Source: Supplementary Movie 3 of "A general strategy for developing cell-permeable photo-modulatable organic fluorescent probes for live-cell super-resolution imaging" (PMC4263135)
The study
The authors build small synthetic probes by joining a cell-penetrating peptide, a recognition unit and an organic dye, and test how they behave in live cultured cells and whether they suit single-molecule localization microscopy, in which images are computed from the positions of individual fluorescent molecules.

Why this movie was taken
It is one of three comparable recordings testing the same actin-probe design with different dyes. Live BSC-1 cells (African green monkey kidney) were incubated with probe 3 (15 µM, 30 min). Probe 3 carries Lifeact, a peptide that binds F-actin reversibly, and PA-RhB, a photoactivatable rhodamine B derivative with a dark and a fluorescent state. Single greyscale panel; brightness is the dye's fluorescence. It appears to be the camera sequence, not a reconstruction, from a laboratory-built TIRF microscope with 561 nm excitation (0.165 kW cm-2) and no ultraviolet activation. 500 frames at 100 Hz (10 ms apart), about 5 s in all. No clock is printed. Scale bar 10 µm.

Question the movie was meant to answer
How does the fluorescence of this dye-labelled probe behave from frame to frame in live cells under these conditions?

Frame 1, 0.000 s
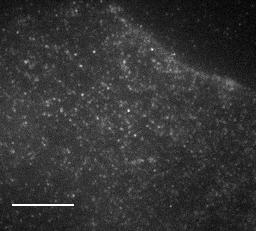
The subject is the actin cytoskeleton at the base of a living BSC-1 kidney epithelial cell, where filaments form a thin cortex under the membrane and, in spread cells, bundles that carry tension to adhesions. TIRF lights only the first 100-200 nm or so above the glass. The cell-penetrating peptide has carried probe 3 inside, and its Lifeact part should bind and leave filaments repeatedly; in other work Lifeact binds with micromolar affinity and stays for well under a second or so. PA-RhB adds a second switch, because a bound probe shows only while its dye is in the fluorescent state. The movie asks how these two cycles combine, frame by frame, without ultraviolet activation.

At the start, most probe is probably dark or unbound: the cell shows scattered, separate puncta over a dim haze and no continuous stress fibres. Freely diffusing probe would blur within 10 ms, so compact spots are probably single or few molecules held still, plausibly on actin, though probe trapped in vesicles or stuck to membrane could look similar. The haze thickens along the cell's free margin, consistent with cortical actin there, while the few faint spots beyond it suggest little probe adsorbed to bare glass. Whether the spots blink needs later frames.

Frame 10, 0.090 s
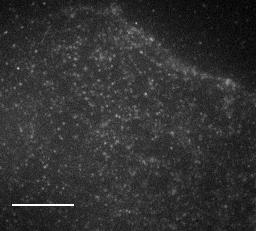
Probe molecules are turning over from one 10 ms frame to the next while the cell beneath stays put. Almost every bright punctum is dark again a frame later, as others light elsewhere with no net loss. The cell's free margin keeps its outline and band of haze, so cell movement is not reshuffling the spots, and cortical actin would hardly remodel this fast.

Individual probe molecules are therefore probably appearing and vanishing, which answers the earlier question about blinking. A spot could end by Lifeact unbinding, the dye going dark or bleaching, and this movie alone cannot separate them. Continuing arrivals suggest a reserve of dark or unbound probe, supplying signal without ultraviolet activation.

The landings are not random. Added together, these ten frames already trace the margin, faint oblique lines inside it that are probably actin bundles, and two round foci under the cell body. Long-lived, probe-filled vesicles cannot explain most puncta, though they might explain the foci; transient membrane binding remains possible for some spots.

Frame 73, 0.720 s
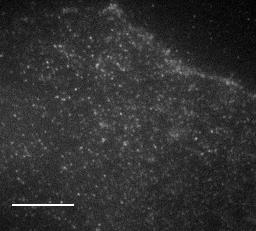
Probe landings now add up to a stable actin architecture, although no single frame shows it. Summed from 0.100 to 0.720 s, the puncta and haze draw thin, continuous bundles running obliquely under the cell body, roughly parallel to the free margin, plus a dense line along the margin and short spikes projecting from it, probably filopodia or retraction fibres. That pattern is what reversible Lifeact binding to stress fibres and cortical actin would give, so much of the signal probably does report F-actin.

The molecules themselves keep turning over: the brightest puncta usually last one 10 ms frame, yet each frame carries about the same number. Bleaching has therefore not visibly depleted the signal; a dark or unbound reserve is probably replacing what is lost.

Two round foci under the cell body behave differently, staying lit in every frame of the interval. They could be compact actin-rich sites or vesicles holding many probe molecules.

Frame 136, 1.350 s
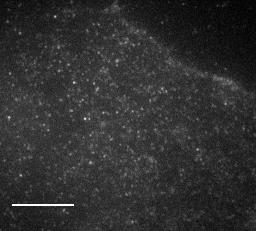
The probe keeps cycling on and off over a cell that is not moving, with no clear decline in its active population after 1.35 s of illumination. The brightest puncta at 1.350 s, including one of a close pair under the cell body, are dark in the frames on either side.

The free margin shows the same turnover: its line stays put, but its brightest stretch changes at random from frame to frame. A few active molecules probably sample a dense, stable actin edge at any instant, though membrane there could host brief binding too. Summed over the interval, the landings redraw the same oblique bundles and margin spikes as before, so the tracks persist while their occupants do not.

Both round foci remain lit, at 1.350 s about as strongly as on average, so vesicles holding probe stay as plausible as actin-rich sites.

Faint spots beyond the cell also change, so some probe probably touches bare glass briefly, and not every spot inside need mark actin.

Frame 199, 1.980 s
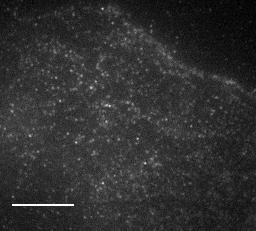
Probe molecules are still turning over on a stationary cell, with no clear loss of active signal by 1.98 s, but they keep returning to the same actin layout. Landings summed from 1.360 to 1.980 s again trace the oblique bundles under the cell body, the dense margin and its spikes, without a detectable shift. Over about 0.6 s the bundles are therefore stable supports being sampled, not structures assembling or sliding.

The two round foci stay lit in every frame and in place; their brightness jitters from frame to frame with no slow rise or fall. Many probe molecules are probably present at each site at once. A compact actin-rich site or a docked, probe-containing vesicle could do this.

Under the cell body at 1.980 s, a few puncta form short rows and a curve. Some may be molecules sharing a bundle, but a row in one frame can arise by chance; recurrence along the same track is the better evidence.

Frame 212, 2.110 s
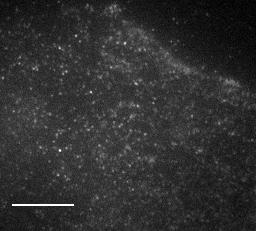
Probe molecules are turning over so quickly that almost no bright punctum survives even to the next frame, 10 ms later. The rows and curve under the cell body at 1.980 s had dispersed by 2.000 s, and another short row near 2.090 s was gone by 2.110 s. In fixed cells, another dye-labelled Lifeact was imaged at about 40 ms, an exposure matched to its mean time on actin (PMC7842966). Spots here end sooner, so dye switching or bleaching probably ends many of them before Lifeact lets go, although binding in this cell was not measured.

Such rows prove little singly, but the landings of this 130 ms interval, added together, already sketch parts of the same oblique bundles and the margin. Actin bundles therefore seem to be present and sparsely sampled.

The two round foci stay lit in place throughout, supporting lasting sites, whether actin-rich or vesicular. The margin also holds position while different stretches of probably the same cortex are sampled.

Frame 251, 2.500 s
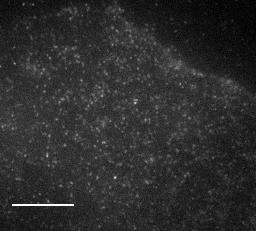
The probe pool is still cycling near steady state halfway through the recording, while the actin it samples stays fixed. Essentially none of the bright puncta lasts beyond a frame or two, yet the number per frame is almost unchanged from the start, so bleaching has not clearly drained the reserve. The fewer bright spots at 2.500 s lie within the usual flicker.

Landings from 2.120 to 2.500 s again add up to the oblique bundles. The hazy curve just inside the margin, seen at 2.110 s and partly again near 2.37 s, lies on a branched actin structure that also stands out in this sum, so it was probably a real track being revisited.

The two round foci under the cell body stay lit throughout without drift, and neither is consistently weak. Steady signal from fixed sites could mean compact actin-rich foci or docked vesicles holding probe.

The free margin has not moved, and its signal again shifts at random along what is probably the same cortex.

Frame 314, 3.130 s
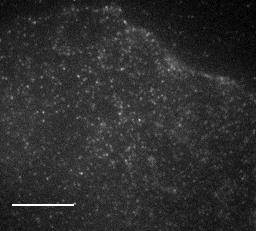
The probe pool is still turning over near steady state at 3.13 s, and its repeat visits trace extended actin bundles. Beneath the cell body, probe lit an oblique streak roughly parallel to the free margin at 2.600 s. Part of that streak lies along a bundle visible when the landings from 2.510 to 3.130 s are added together, and the same line appeared in each earlier sum. Successive molecules are therefore probably sampling a stable stress fibre. Its patchiness in single frames is expected when each molecule shows for only about 10 ms; a membrane fold is a less likely cause of several long, parallel, straight lines.

Both round foci remain lit in place. Their persistence favours anchored sites but does not say whether they are actin or vesicles.

Puncta also trace the edge beyond the corner, where the sum shows a continuous thin line, consistent with cortical actin on both sides. The spikes along the free margin have not visibly grown or retracted.

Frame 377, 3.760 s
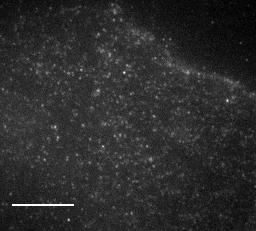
Probe exchange continues near steady state at 3.76 s on a cell whose outline is still fixed. The especially strong spot at 3.340 s was dark again one frame later, as were nearly all the brightest puncta at 3.760 s. Fresh bright spots keep appearing, so the reserve of dark or unbound probe is evidently not exhausted.

The oblique streak is not obvious in single frames after 3.130 s, but the bundle beneath it has not gone: landings from 3.140 to 3.760 s, added together, redraw the same parallel lines. Sparse sampling hides a real bundle from any one frame.

Both round foci stay lit in place through the interval, fluctuating without a sustained dip, which fits sites holding several active probe molecules at once, whether in an actin patch or a docked vesicle.

The free margin is the densest track, often strongest toward the far end from the corner, as expected if its cortex offers denser or more accessible binding sites, although folded membrane could contribute.

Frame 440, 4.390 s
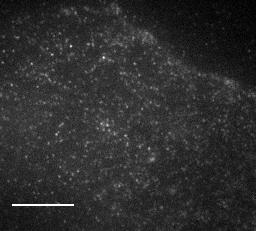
The probe pool is still exchanging near steady state at 4.39 s, while the cell's outline stays put. Two especially strong puncta at 4.280 s were dark one frame later, yet many spots remain active, so illumination has not visibly exhausted the dark or unbound reserve.

The short row at 3.860 s, the streak at 4.280 s and the cluster now all lie at or beside one of the two round foci beneath the cell body. That focus stays lit in every frame between them, so these shapes are probably the changing positions of its few brightest molecules, with some from neighbouring actin, and not separate structures. The other focus is lit throughout as well.

Landings summed from 3.770 to 4.390 s again give the parallel oblique bundles and the margin spikes in unchanged positions. The cortex and bundles are therefore stable over this time, and the margin's shift from a thin line at 4.280 s to patchy haze is only changing occupancy.

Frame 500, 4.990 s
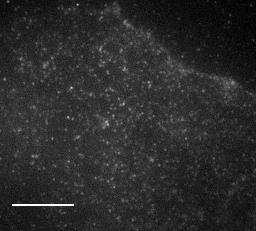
The probe pool ends the recording much as it began, with individual molecules appearing and vanishing on a cell that has not moved. Strong spots at 4.690 and 4.890 s were dark in the next frame. The number of spots per frame has fallen by only about 4% since the start, so about 5 s of illumination has barely drained the dark or unbound reserve.

The compact cluster beneath the cell body marks a round focus that has been lit in every frame; the second focus is lit too. Their signal flickers less for its brightness than the margin's, as expected if many dim molecules share the site, so a docked vesicle holding probe is at least as likely as an actin-rich spot.

Probe outlines much of the free margin as a thin line, consistent with lasting cortical actin sampled by short-lived visits. Single frames never show continuous stress fibres, but landings over the last 0.6 s again add up to the same parallel bundles. Unbinding, dye switching and bleaching remain inseparable here.

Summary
Probe 3 reports actin through two coupled cycles: Lifeact binds and leaves filaments, and PA-RhB is visible only in its fluorescent state. A molecule held still near the glass makes a compact spot; a freely diffusing one mostly adds to the haze. From 0.000 to 4.990 s the BSC-1 cell showed scattered puncta, nearly all gone one 10 ms frame later. New ones replaced them, with only about a 4% fall in number, so a dark or unbound reserve probably kept supplying signal without ultraviolet activation. The cell did not visibly move. No single frame shows continuous fibres, but landings added over about 0.6 s draw the same structures each time: parallel oblique bundles under the cell body, a dense free margin and short spikes along it. Probe was thus sparsely sampling a stable actin cytoskeleton. Two round foci stayed lit throughout.

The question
The movie answers the question well for frame-to-frame behaviour. The dye-labelled probe gives sparse spots that mostly last no more than about 10 ms: on average only about 2% of a bright spot's signal remains in the next frame. In the companion recording of the same probe design with RhB, over 40% remains. The different cell and denser signal there call for caution, but this suggests that PA-RhB's switching or bleaching, more than Lifeact unbinding, ends most spots here. Steady supply and compact spots suit single-molecule localization. The movie does not directly separate unbinding, switching and bleaching, or prove that each spot is one molecule. Actin labelling is supported by shape: bright spots in the second half fall about 1.9 times as densely on bundles mapped from the first half as between them. Some unspecific signal remains possible.

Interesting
Two round foci under the cell body, about 0.8 µm across and wider than single spots, are lit in every frame and do not drift. They flicker less for their brightness than the margin does, so many probe molecules probably share each. They could be endosomes holding probe, since cell-penetrating peptides often stay trapped there (PMC8412273), or compact actin-rich sites. I am sure they persist, but unsure what they are. Endosome, paxillin or clathrin markers, and repeating after latrunculin, would help.

Probe favours the margin, especially its corner and the end far from it. The cortex may be denser there, or the membrane may be folded or closer to the glass. The enrichment is clear; its cause is not. A membrane dye and phalloidin staining after fixation would separate these.

Brief, faint spots appear on the glass beyond the cell, roughly 15 times sparser than under it and slightly longer-lived. Leftover probe may bind there, so a few spots under the cell may not report actin. A probe with scrambled Lifeact, more washing and cell-free dishes would measure this background.

